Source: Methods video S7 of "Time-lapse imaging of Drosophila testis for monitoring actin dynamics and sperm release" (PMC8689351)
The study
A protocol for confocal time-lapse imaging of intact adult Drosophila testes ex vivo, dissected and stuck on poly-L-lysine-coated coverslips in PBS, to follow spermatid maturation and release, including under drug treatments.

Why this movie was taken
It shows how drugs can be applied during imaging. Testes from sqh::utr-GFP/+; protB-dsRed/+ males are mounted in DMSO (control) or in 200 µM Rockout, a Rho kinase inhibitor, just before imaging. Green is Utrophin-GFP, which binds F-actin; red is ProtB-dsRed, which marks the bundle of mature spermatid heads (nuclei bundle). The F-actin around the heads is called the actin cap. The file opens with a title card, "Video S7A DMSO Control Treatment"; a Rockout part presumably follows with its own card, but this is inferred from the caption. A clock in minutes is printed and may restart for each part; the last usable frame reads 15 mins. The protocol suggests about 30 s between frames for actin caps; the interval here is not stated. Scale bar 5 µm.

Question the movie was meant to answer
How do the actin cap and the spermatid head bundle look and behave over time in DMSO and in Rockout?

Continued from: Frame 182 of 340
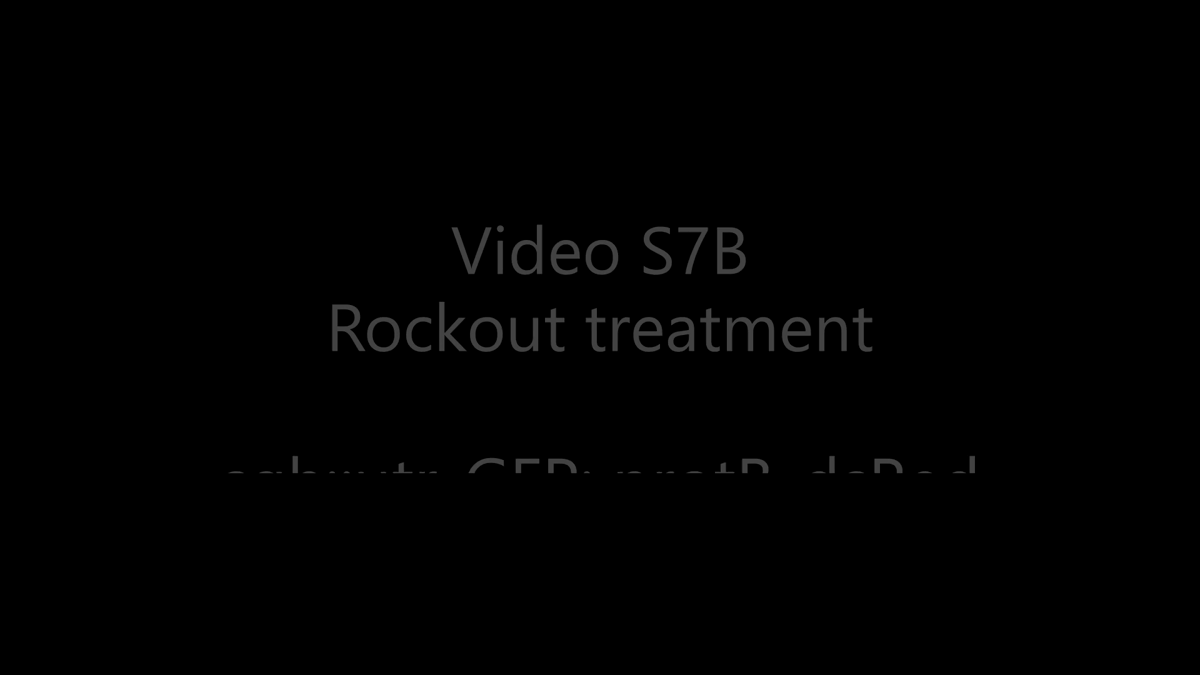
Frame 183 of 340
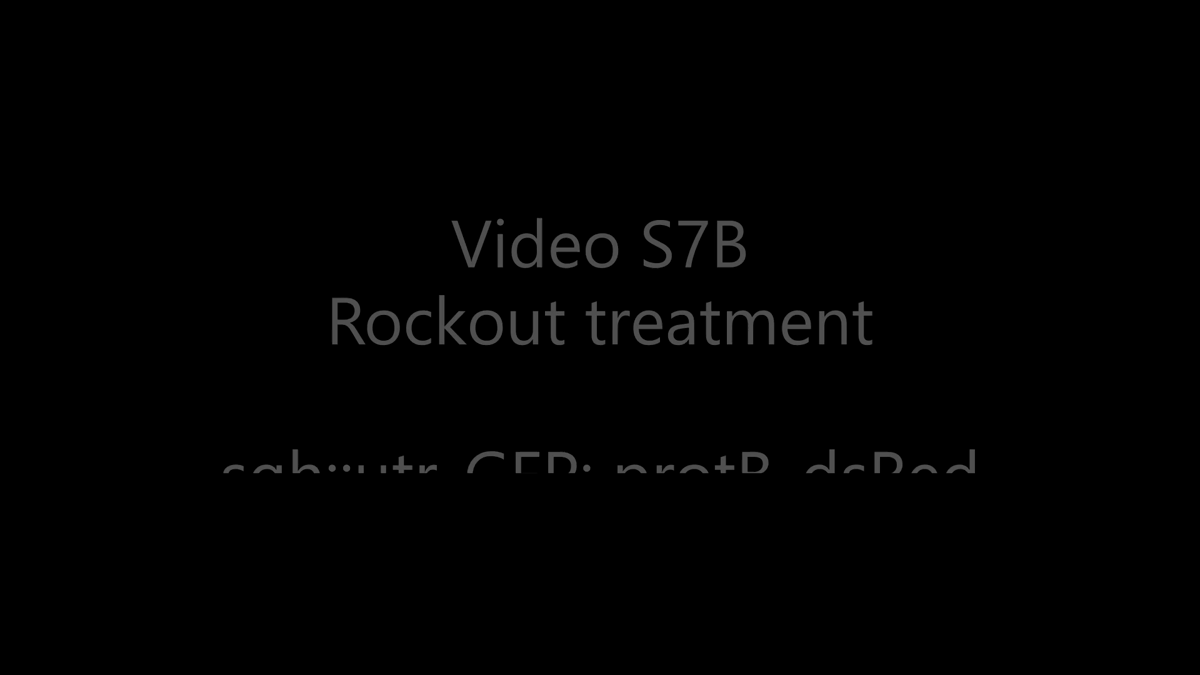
No testis tissue is in view, so neither the head cyst cell's cap nor its spermatid bundle can yet be said to respond to Rockout; only the title card has come up slightly further, and no experimental time can be read from it.

The genotype line, now a little more legible, again reads as sqh::utr-GFP with protB-dsRed. As in the control, Utrophin-GFP will therefore report F-actin and not the phosphorylation of the myosin light chain, the step Rho kinase promotes. Nothing in this movie will directly show that Rockout has blocked the kinase inside the cyst cell; that must be inferred from how the cap and heads behave. An unchanged cap could mean that the clamp does not need Rho kinase over these minutes, or simply that too little drug had reached the cell.

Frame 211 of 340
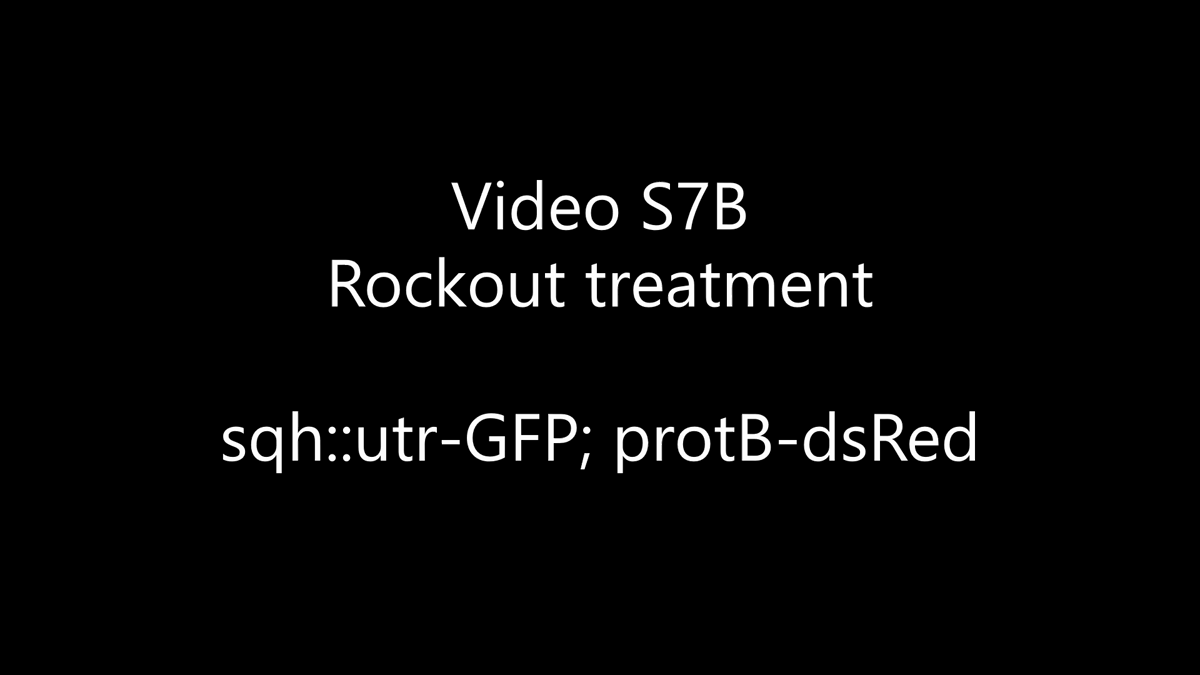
No head cyst cell or spermatid bundle has come into view, so the effect of Rockout on the cap and heads is still unknown. The fully legible card confirms that the reporters are the same as in the control, so the two parts can be compared for F-actin and head arrangement, though not as one continuous cyst.

Rockout bathes the whole testis, so it may also act on Rho kinase in other cells, including the muscle sheath and perhaps the tail cyst cell. If the sheath helped cause the large shifts seen in DMSO, a stiller bundle under Rockout could mean a relaxed sheath and not a changed clamp. Less cap actin could then be indirect too, if heads press less into the cyst cell. Heads splaying without obvious tissue movement would point more directly to a weakened grip.

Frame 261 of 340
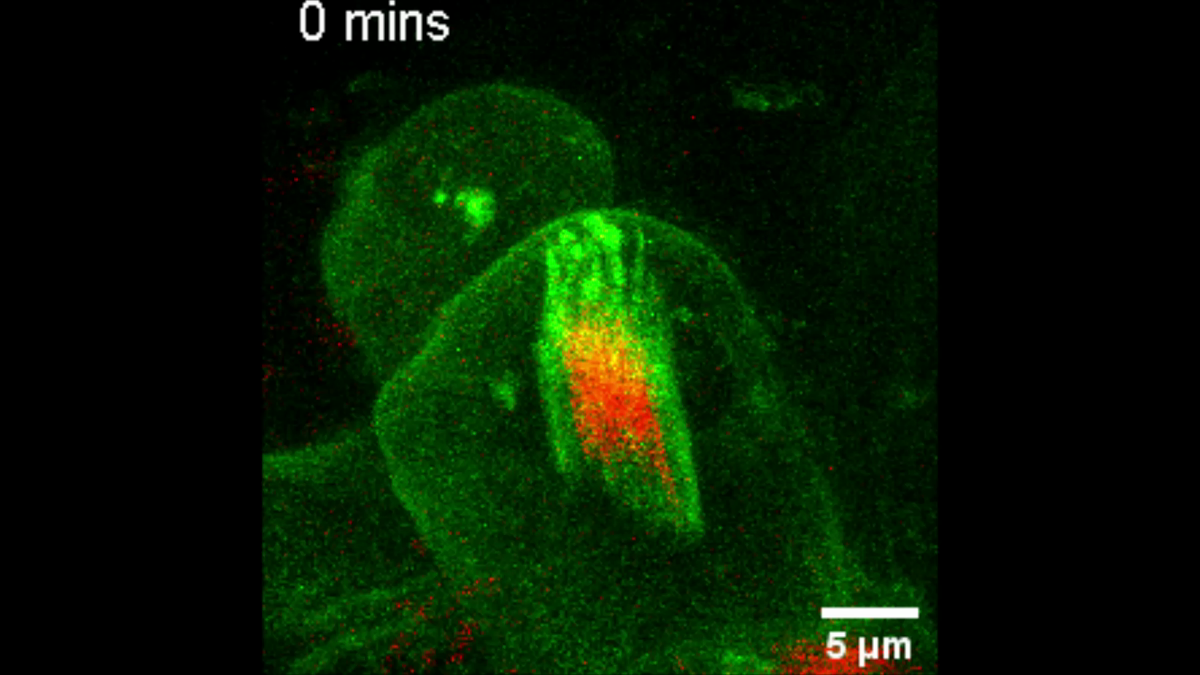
In this Rockout-treated testis, a different cyst starts with its heads tightly bundled and well sheathed, so at 0 min neither the grip nor the F-actin has visibly failed. ProtB-dsRed shows a compact bundle about 4-5 µm wide, with one or a few heads extending further tailward along one flank. Utrophin-GFP lines both flanks for most of the bundle's length and continues about 5 µm beyond the nuclei as parallel strands and clumps reaching the cortex of a large domed cell.

That cell is probably the head cyst cell, though a terminal epithelial cell enclosing it is possible. The dark gaps between strands may be membrane folds holding the heads' unlabelled acrosomal tips.

This cap is more stranded and covers more of the flanks than the control's at 0 min. Early inhibition could contribute, but cyst stage or optical plane could explain it too, so the useful test is whether this cyst changes from here.

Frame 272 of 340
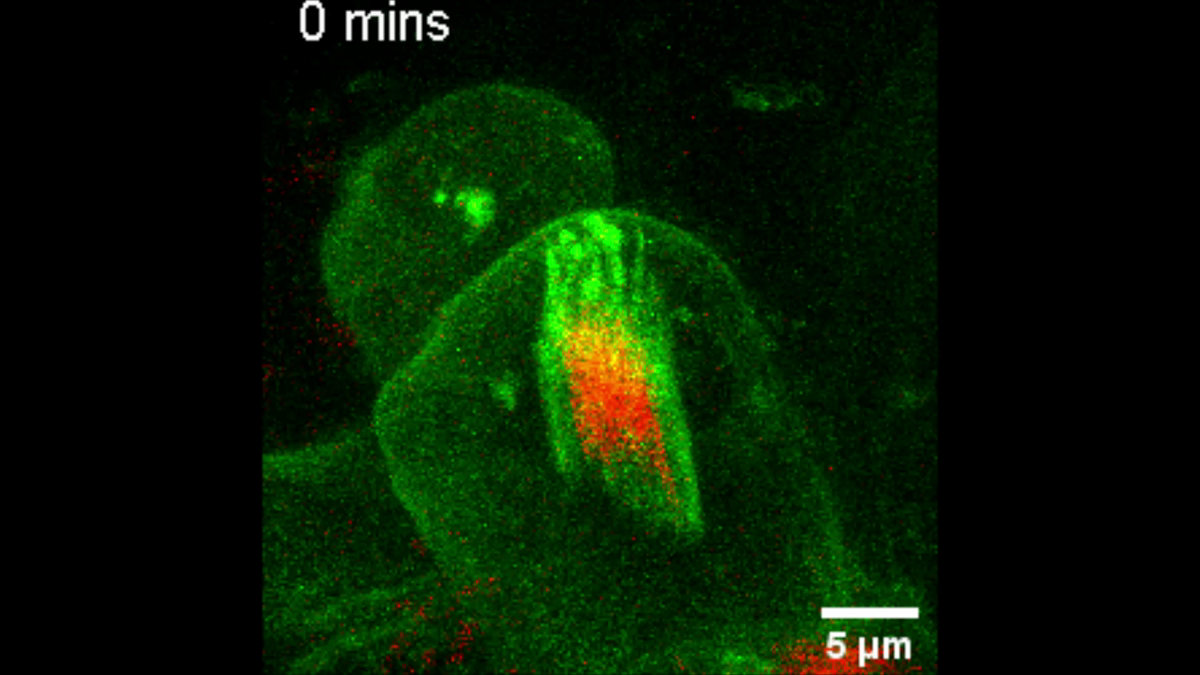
The head cyst cell and its spermatid bundle have not visibly changed, because this is still the same 0 min moment held on screen: the clock and even the grain of the Utrophin-GFP and ProtB-dsRed signals are identical. The intact sleeve and tight heads are therefore not evidence that this cyst resists Rockout, nor that the drug has yet to reach it.

The baseline does offer two places to look for an effect. If Rho kinase activity maintains the grip, the flanking actin might retract or the heads fan apart, probably first at the tail-facing end, where one or a few heads already extend beyond the rest. If it mainly preserves filaments, the strands between the nuclei and the cell cortex might thin while the heads stay aligned. A patch of ProtB-dsRed at the edge of the field is probably another bundle, but too little of it is visible to serve as a comparison.

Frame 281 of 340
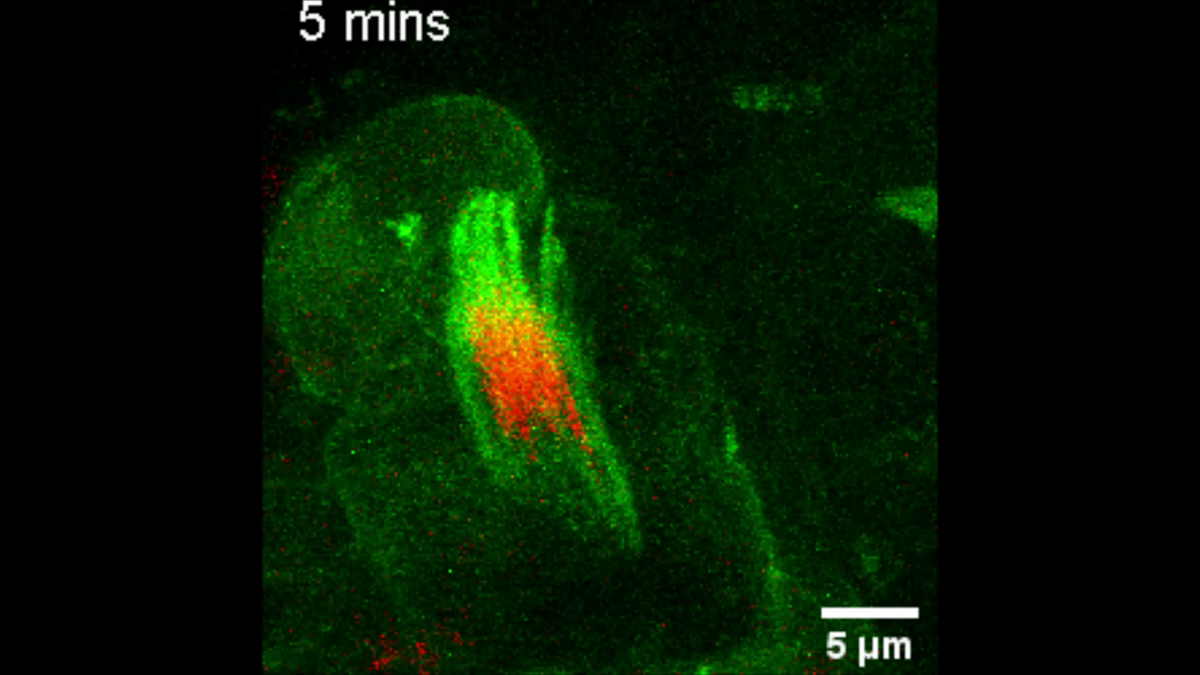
Five minutes into Rockout, the head cyst cell still grips its spermatids: the ProtB-dsRed bundle keeps about the same width, and both flanking Utrophin-GFP sheaths still run tailward past most of the heads. Neither lasting splaying nor general loss of F-actin is visible. Cap and heads have moved together by almost 5 µm, mostly sideways, with a slight tilt, so local tissue movement has not stopped under the drug.

The clearest change lies ahead of the nuclei. The domed cell's cortex no longer shows over the tips, and the cap now lies within the outline of the round cell next to it, whose cortex arches about 5 µm ahead. The cap may have pressed the domed cell into this neighbour, or the two cells may simply overlap in a different optical plane. The clumps at the cap's front have given way to smoother strands, and the narrow gap along one flank has widened to roughly 1.5-2 µm, leaving a strand apart from the main cap. Reduced contractility could loosen actin-lined folds this way, but the change of plane could also account for it. The tail-facing end looks more notched between the main group and the flank heads, a possible early loosening that needs the next time point.

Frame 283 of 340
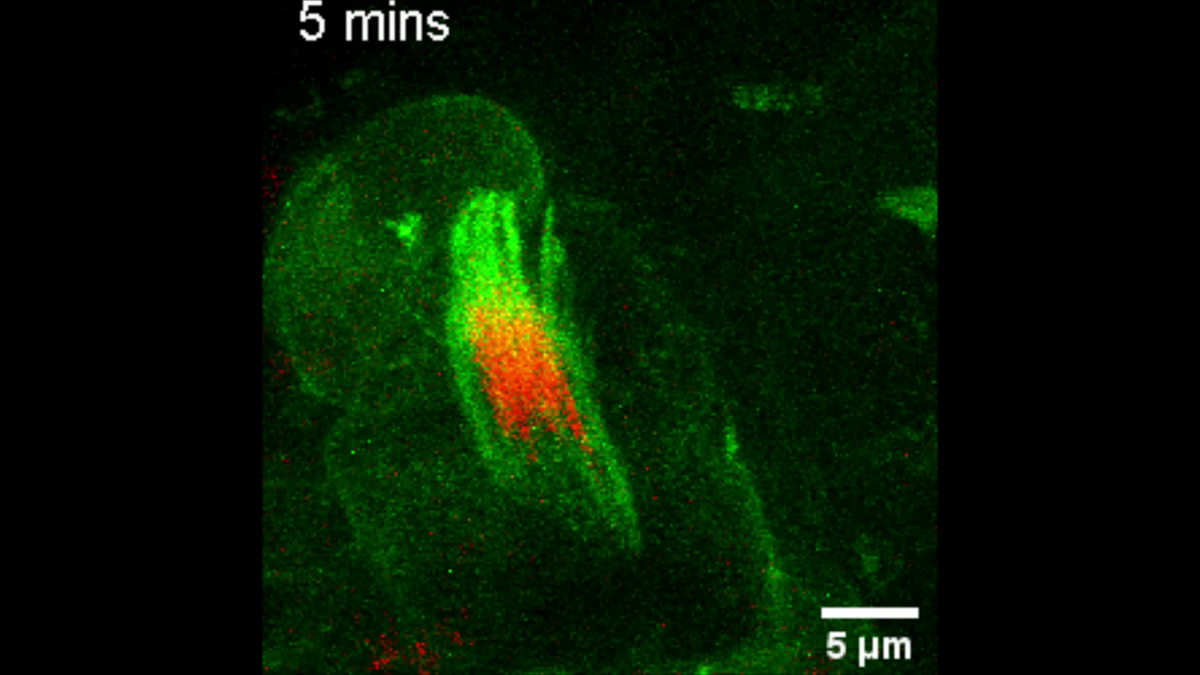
The head cyst cell and its spermatids have not visibly changed, because this is still the same 5 min moment held on screen, down to the grain of the Utrophin-GFP and ProtB-dsRed signals. The tight bundle and intact sheaths are therefore no further evidence that the grip survives Rockout.

The thin arch ahead of the actin strands belongs to the neighbouring round cell: it encloses that cell's own actin clump, and both had shifted by the same amount since 0 min. Its near flank runs down almost to the separate strand, so that strand may be a continuation of the round cell's cortex, or the membrane where the two cells meet, and not part of a cap that has come apart. This weakens the case that the gap shows a loosened, actin-lined fold. Heads fanning apart at the notched tail-facing end would be a clearer sign of a weakened clamp.

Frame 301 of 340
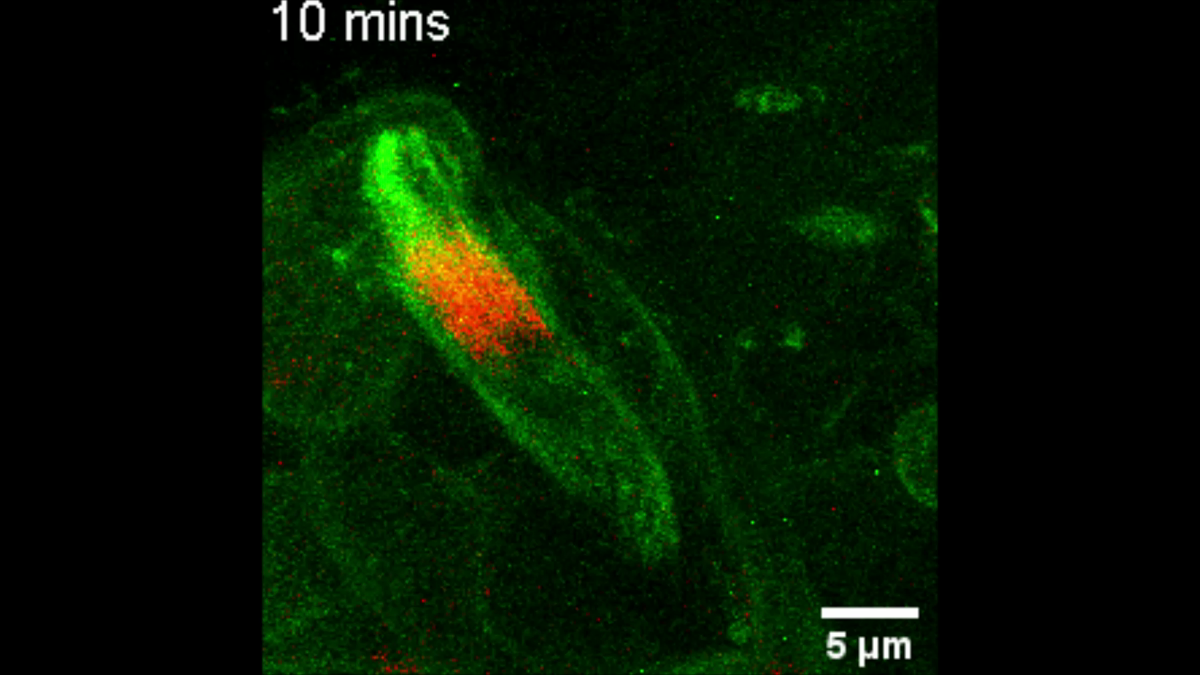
Between 5 and 10 min in Rockout, cap and heads probably press further into or under the neighbouring round cell while the spermatids stay bundled. They advance about 5 µm and tilt by some 15-20°, and the nuclei stay as far behind the cap's tip as before, so the heads move with their cap and not deeper into it. The round cell's cortex and its actin clump shift mainly sideways, so the cap ends up about 2 µm from that cortex, down from 5. Drift alone does not explain this, but overlap in depth or a changed optical plane may contribute.

Tailward, fainter Utrophin-GFP sheaths now extend about 12 µm behind the nuclei and nearly converge. The cyst may be stretching, or more of its length may be in plane.

The cap stays dense on one flank, with thin strands around dark gaps on the other, but its F-actin is thinning: its well-labelled area falls by about a quarter, while ProtB-dsRed is nearly steady. Loss of filaments without Rho kinase would fit, though the round cell's actin clump fades too, which points partly to focus. The possible loosening at the tail-facing end has not become splaying.

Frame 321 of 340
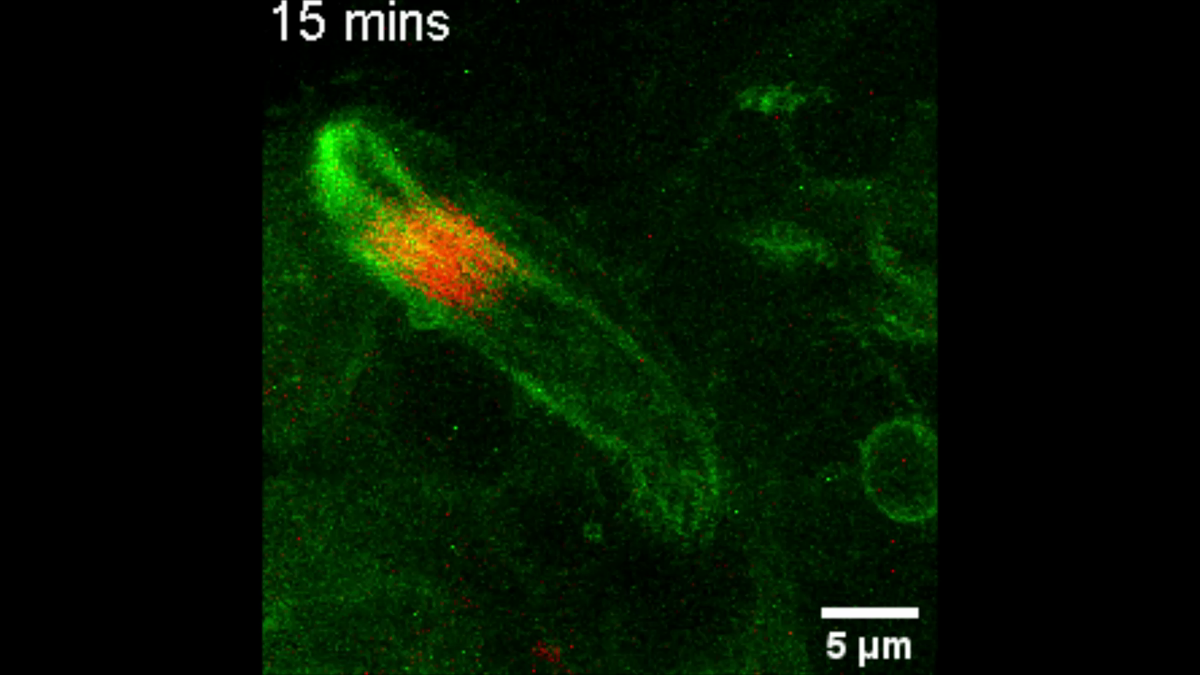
Fifteen minutes into Rockout, the head cyst cell still holds its spermatids together, although its cap has lost much of its visible F-actin. The ProtB-dsRed bundle is about 5 µm wide, its tail-facing end shows no fanning, and both flanks remain sheathed. Heads and cap shift 2-3 µm and tilt another 10° or so; some neighbouring structures shift the same way, so part of this is probably tissue movement.

The cap is now a hollow loop, denser along one flank and closed at the tip, with a single strand opposite in place of several. Utrophin-GFP above background is down by almost half since 0 min, against about a fifth for ProtB-dsRed, and actin elsewhere in the field has not faded uniformly, so bleaching alone is unlikely. The DMSO cap had more than doubled by this time. Loss of Rho kinase-dependent filaments would fit, but so would cyst stage or a cap leaving the optical plane, with one cyst per treatment.

Behind the heads, the sheaths thin to two edges that narrow only from about 5 to 3-4 µm some 15 µm tailward and end in a faint mesh. The cyst probably curves out of plane there. Within 15 min, then, Rockout thins the visible cap without splaying the heads.

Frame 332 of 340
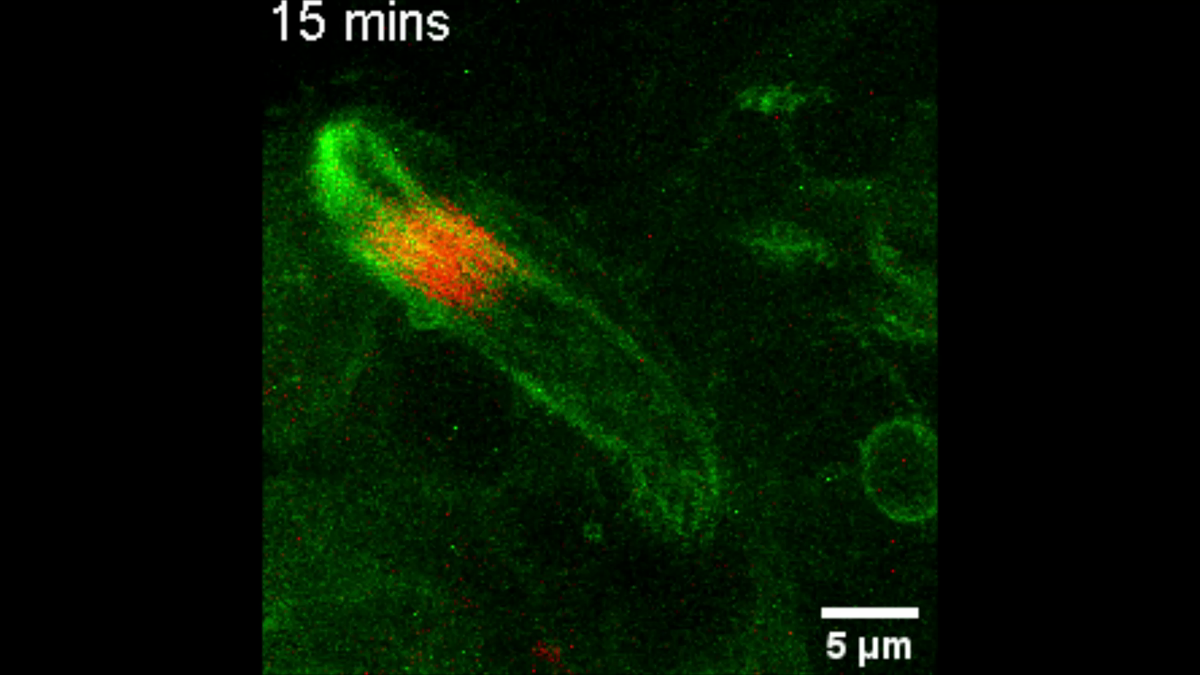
The head cyst cell and its Rockout-treated spermatids have not visibly changed: this is the same 15 min moment held on screen, down to the grain of the Utrophin-GFP and ProtB-dsRed signals. The hollow, thinned cap and tight heads therefore gain no support as a stable end state.

In both treatments the cyst cell keeps its heads bundled and sheathed at every sampled time from 0 to 15 min, while the caps go opposite ways: the DMSO cap thickens into a hood and the Rockout cap thins to a hollow loop. That would fit a role for Rho kinase in maintaining or reinforcing cap actin, with the remaining sheath, adhesion to the heads or a slower-acting loss of grip explaining why they have not splayed. In other work, caps in testes given latrunculin B broke down over 10-30 min and heads were lost from their bundles (PMC2683793), so 15 min may be too short to see the outcome. With one main cyst each, 5 min sampling and shifting focus, this remains a hypothesis.

